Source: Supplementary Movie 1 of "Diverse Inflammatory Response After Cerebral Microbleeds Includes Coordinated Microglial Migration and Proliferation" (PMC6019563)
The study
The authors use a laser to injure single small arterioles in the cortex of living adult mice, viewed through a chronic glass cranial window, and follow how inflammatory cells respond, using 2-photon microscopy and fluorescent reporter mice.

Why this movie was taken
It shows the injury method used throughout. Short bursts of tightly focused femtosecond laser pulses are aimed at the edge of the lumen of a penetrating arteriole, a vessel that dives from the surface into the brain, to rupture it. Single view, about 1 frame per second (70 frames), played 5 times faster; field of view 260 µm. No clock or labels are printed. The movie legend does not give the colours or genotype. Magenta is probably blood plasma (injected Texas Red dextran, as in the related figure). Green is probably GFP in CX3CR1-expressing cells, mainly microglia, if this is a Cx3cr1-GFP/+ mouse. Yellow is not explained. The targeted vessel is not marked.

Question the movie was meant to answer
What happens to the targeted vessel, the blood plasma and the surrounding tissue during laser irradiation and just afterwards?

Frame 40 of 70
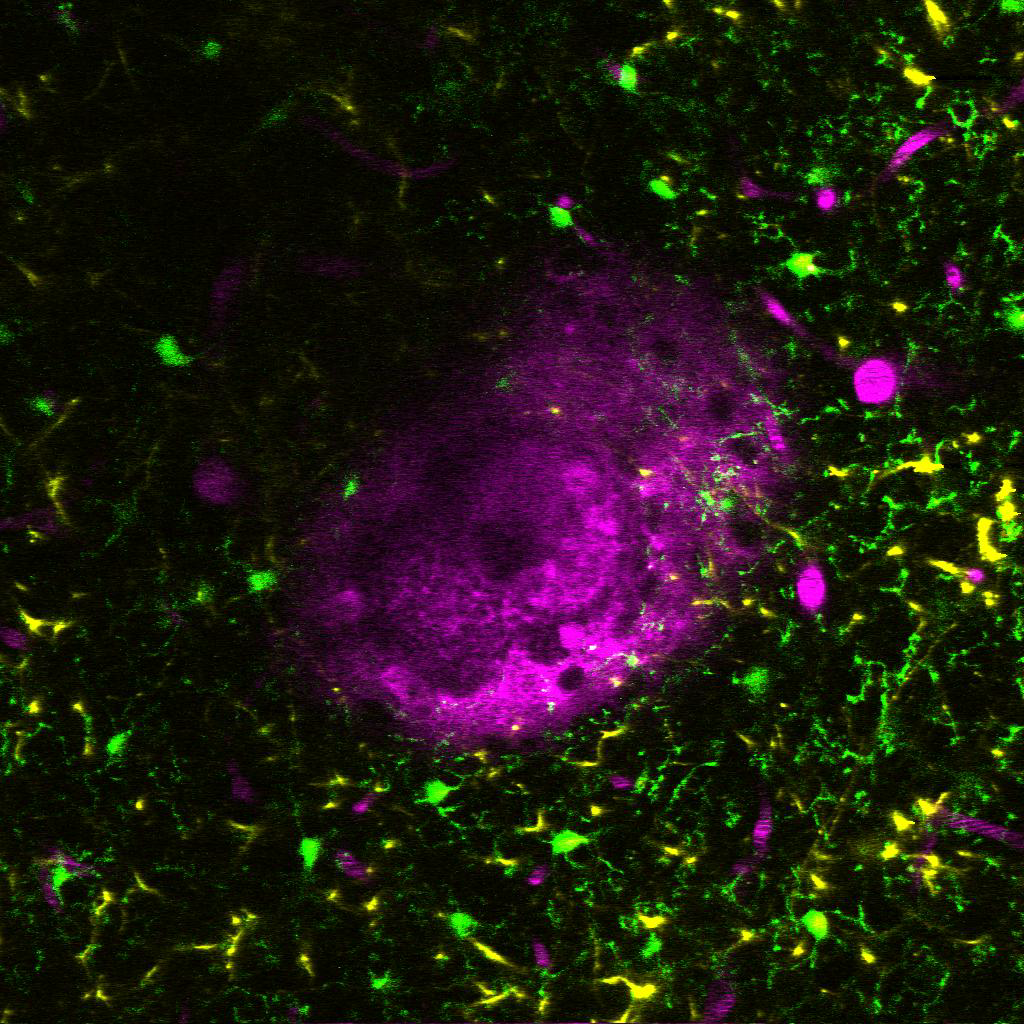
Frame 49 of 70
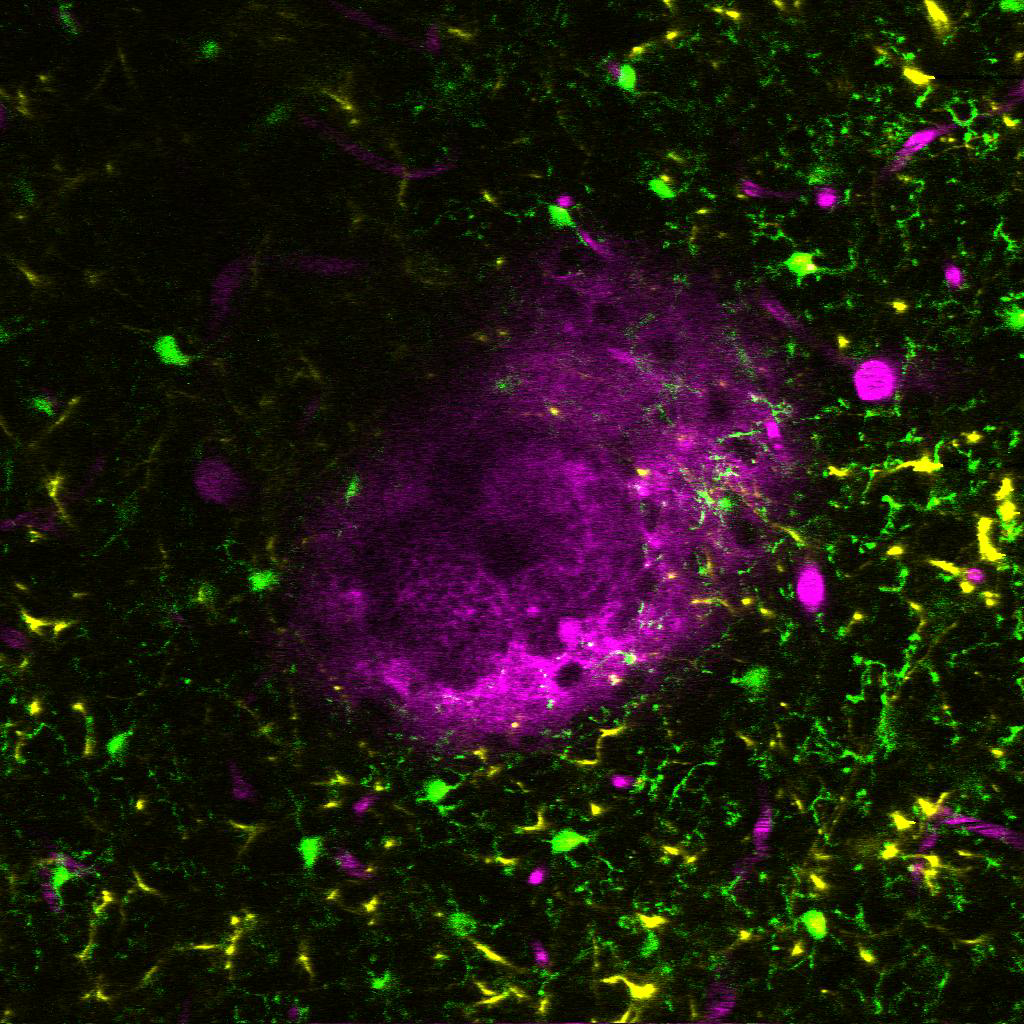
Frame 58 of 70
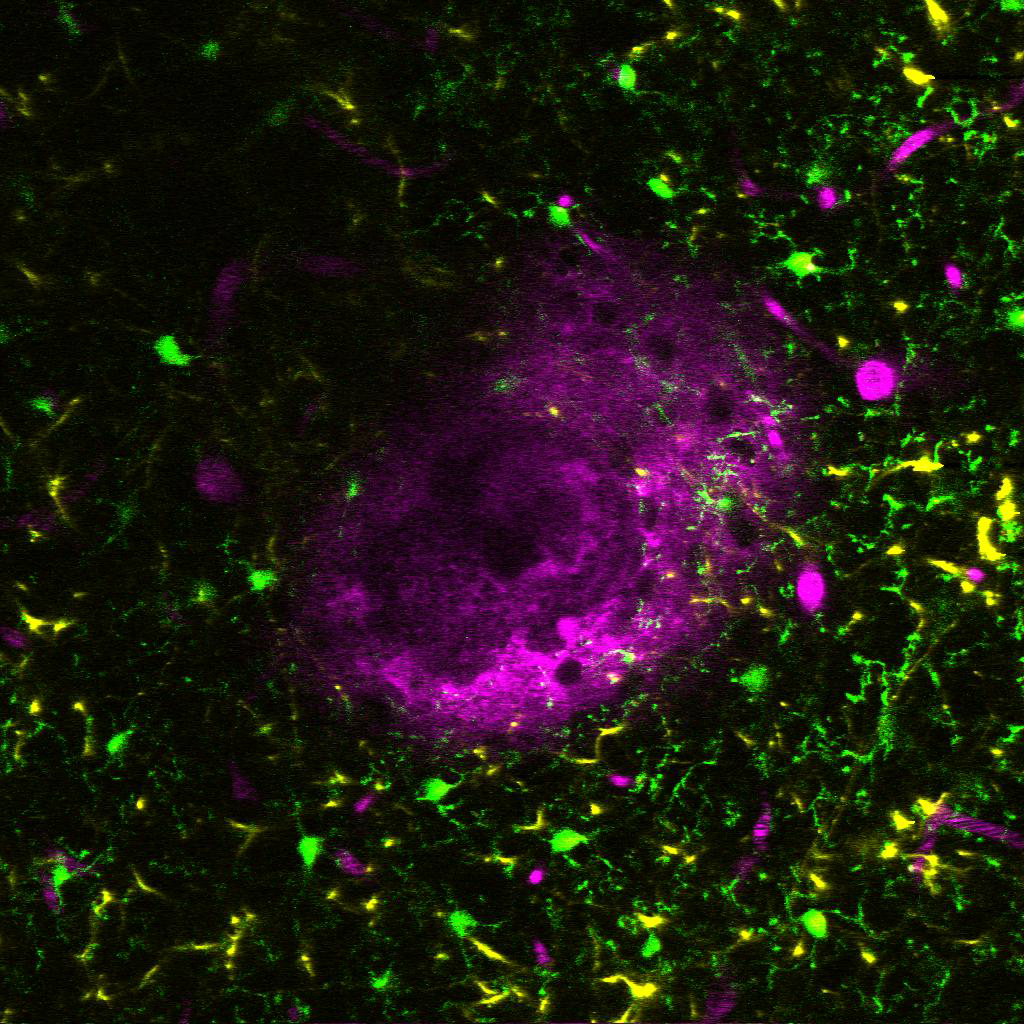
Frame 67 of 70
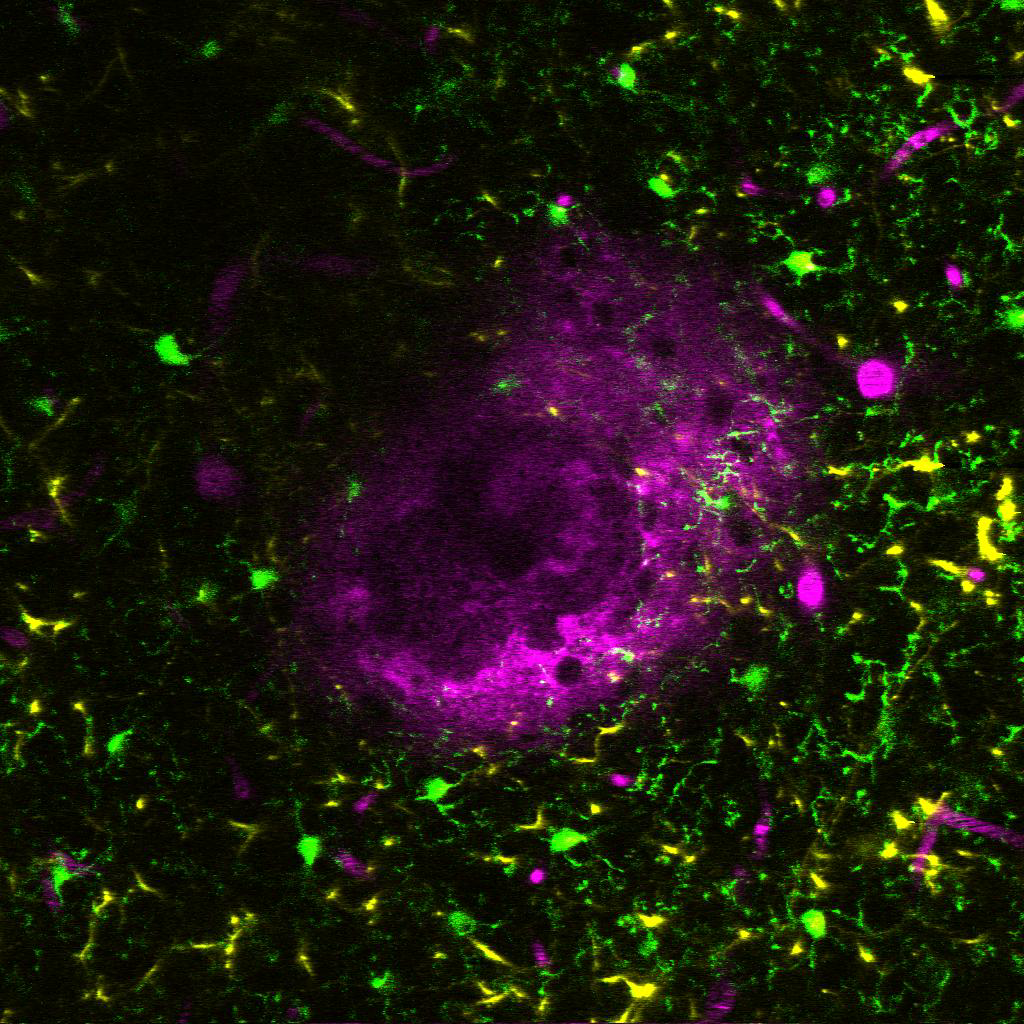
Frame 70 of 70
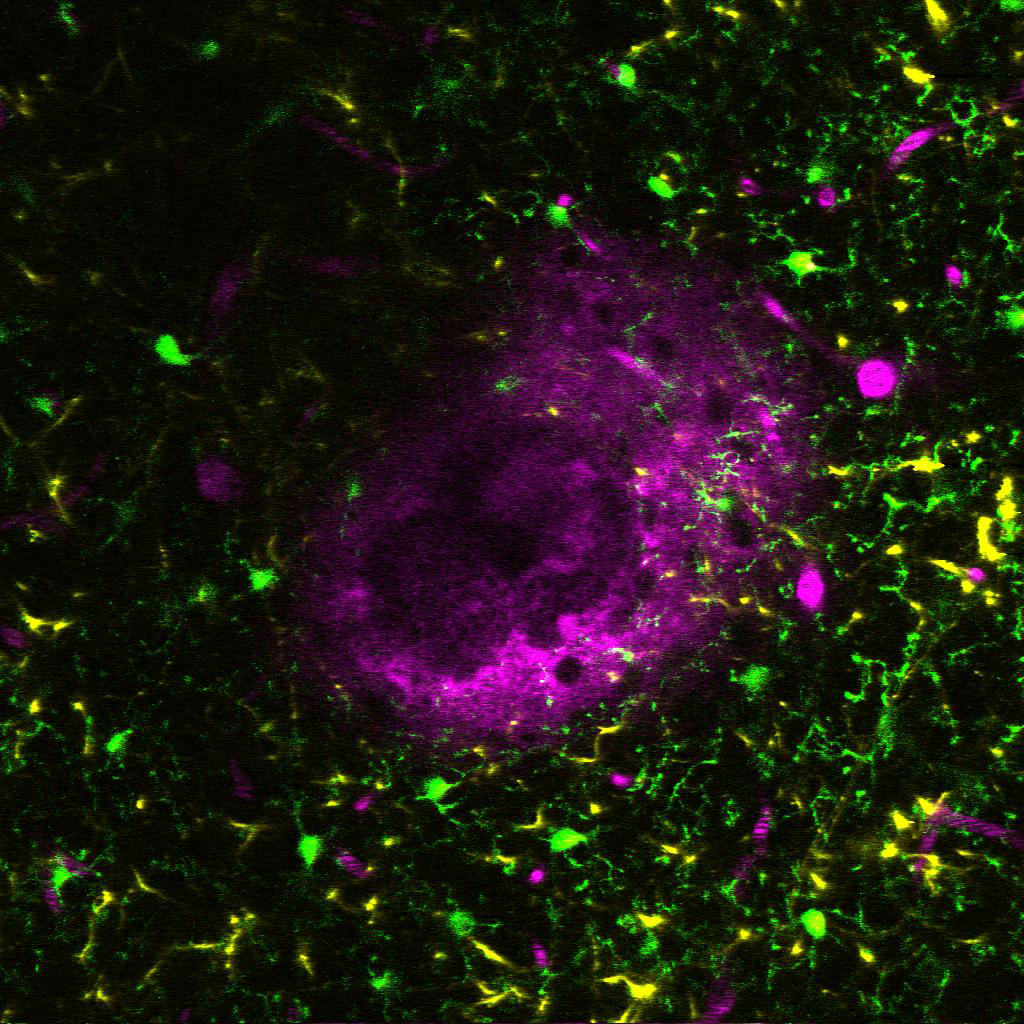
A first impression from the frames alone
A rounded chamber, wider than the old lumen, takes shape over the rupture site. Seen: from about frame 36 a smooth-edged rounded domain of intermediate plasma signal, roughly twice the width of the former lumen by eye, lies over the lumen's old position. A brighter crescent bounds it on one side and the dye-poor core sits at its lower edge. It holds its place to frame 70. The notes record that the last second-to-second plasma changes lie in this area. Inference: this could be a recirculating chamber fed by the break and walled by packed cells or early platelet and fibrin deposit, like a tiny pseudoaneurysm. It could also be the injured vessel itself, widened or cut obliquely. The notes treat the core and crescent separately and do not consider that together they may outline one compartment.

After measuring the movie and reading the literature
A smooth round patch marks the burst artery
In one filmed brain bleed, a smooth round patch nearly twice as wide as the burst artery appears over its old position; it is more likely the artery itself, pushed aside, widened or shaded by blood, than a new blood-filled sac, but no test in the movie can prove either.

The tests that would identify this structure (a wall label, a line scan, a z-stack, a second dye bolus) cannot be run on this movie, and it shows a single bleed (1 of 1). What follows is a description with a preferred reading.

When the arteriole bursts, blood fills a cavity around it within a frame and all eight tracked points of tissue move outward. A rounded domain then emerges in this blood, gradually from about frame 29. Its west and north edge fits a circle 30-33 µm across, against 16.4 µm for the lumen before injury. It is rounder than chance only late: P = 0.18 at frames 42-46, 0.005 at 62-66. It is not one closed compartment. It is brighter than its surroundings to the north-west, darker than the crescent to the south-east, and cut by the dark core. The old lumen site itself dims from 103 to 41 between frames 40 and 70, while the north-west lobe keeps more of its dye.

Red cells that have stopped leave the same dark spots in every frame. Early, nearly everything lacks such frozen texture: 14 of 14 patches inside the domain and 63 of 87 outside at frames 17-26. Late, 11 of 13 inside still do, against 16 of 58 equally bright patches outside. So much of the surrounding blood sets while the domain stays smoother. But a coarser measure weakens this (5 of 13 against 6 of 58), and smooth patches also lie beyond the circle on its shaded northern side, where blur could explain them. Nor does smoothness prove an open vessel: intact lumens pass before injury (3 of 3) but fail late (0 of 2). Mixing shrinks from 1,689 to 101-153 µm², runs mainly along the south-east border and the old lumen, and nearly ends by frame 59.

I favour the arteriole itself, pushed aside, widened or cut obliquely and shaded by blood, at about one in two. The displacement source lies below the old lumen, so an upward shift is expected. Earlier work with this injury found the target still flowing inside a core of packed red cells, and the source paper says flow was not disrupted. In another bleed, Figure 3A shows the target as a wider, paler round disc at 4 h, though hours later and in projection.

A coincidence of unrelated edges or a still plug remains possible. A tiny pseudoaneurysm is not excluded, but no wall, circulation or connection is shown, and late movement skirts the lobe rather than filling it.

The same structure is visible without comment in Figure 1A's '10 s' panel. What is left as new is small: a description, in one bleed, of a smooth round patch inside the packed-cell core.

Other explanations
1. Edges of unrelated parts (crescent, core, shading blur) that happen to form a circle: about 0.2. For: opposite edge polarity; P = 0.18 early; smooth shaded patches beyond the circle to the N-NW. Against: late P = 0.005; the edge holds for 30 frames; the authors' figure shows the same shape. 
2. Still, cell-poor pocket of plasma, fibrin or platelets: about 0.15. For: smooth, fluctuation at static level late, core deepening. Against: cell-free plasma should be bright; shading could explain this. No label, untested. 
3. Fluid pocket or tiny pseudoaneurysm fed by the break: about 0.1. For: plasma changes at the old-lumen centre and crescent until about frames 46-58; width. Against: movement runs mainly along the SE border, not in the lobe; outline open on the core side; dye falls; movement ends. No circulation or connection shown. 
4. Saturation, drift or display artefact: under 0.05. Tested regions are unsaturated late and the edge is stable; shading does affect absolute brightness.

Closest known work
Nearest: PMC3197572 (opened), same laboratory and model. Same: packed red cells exclude dye and form a dark core around the target, ringed by plasma; red-cell bleeding half-time 0.66 s, plasma 17 s, read as a clot porous to plasma; target still flowing. Left as new: only the description of a smooth rounded domain within the core and of cell texture setting progressively around it, in one bleed. 
PMC6319729 (opened): same model, dark core evident by 20 s, final size by about 1 min; no internal structure in the passages read. 
PMC8445961 (opened): jugular puncture clots capped over a cavity continuous with the lumen; an analogue for a walled chamber, but in a large vein, at minutes, by electron microscopy. 
PMC3665593: search result only, not opened. Searches for pseudoaneurysm or bleeding-globe analogues gave clinical large-vessel cases.

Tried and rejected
Line-streak flow test: uninformative; an intact capillary gives about zero and the dim core gives high values. 
Texture as a lumen fingerprint: rejected after controls. It passes 3/3 vessels before injury but 0/2 late, and my first comparison left out the shaded vessel at 15-18%. 
'Only the domain stays unfrozen': rejected, since 23/88 outside patches are also smooth late, 22 of them N-NW. 
Brightness alone: rejected because overlying blood shades unevenly. 
Fixed-window brightness of the intact vessel: it drifts about 14 px. 
Clock from laser flashes in frame 6 (rows about 851-923): if pulses are at 1 kHz they suggest about 1.5 s per frame, but this rests on assumed scan geometry, so times are in frames. 
Size of predicted vessel displacement: used for direction only.

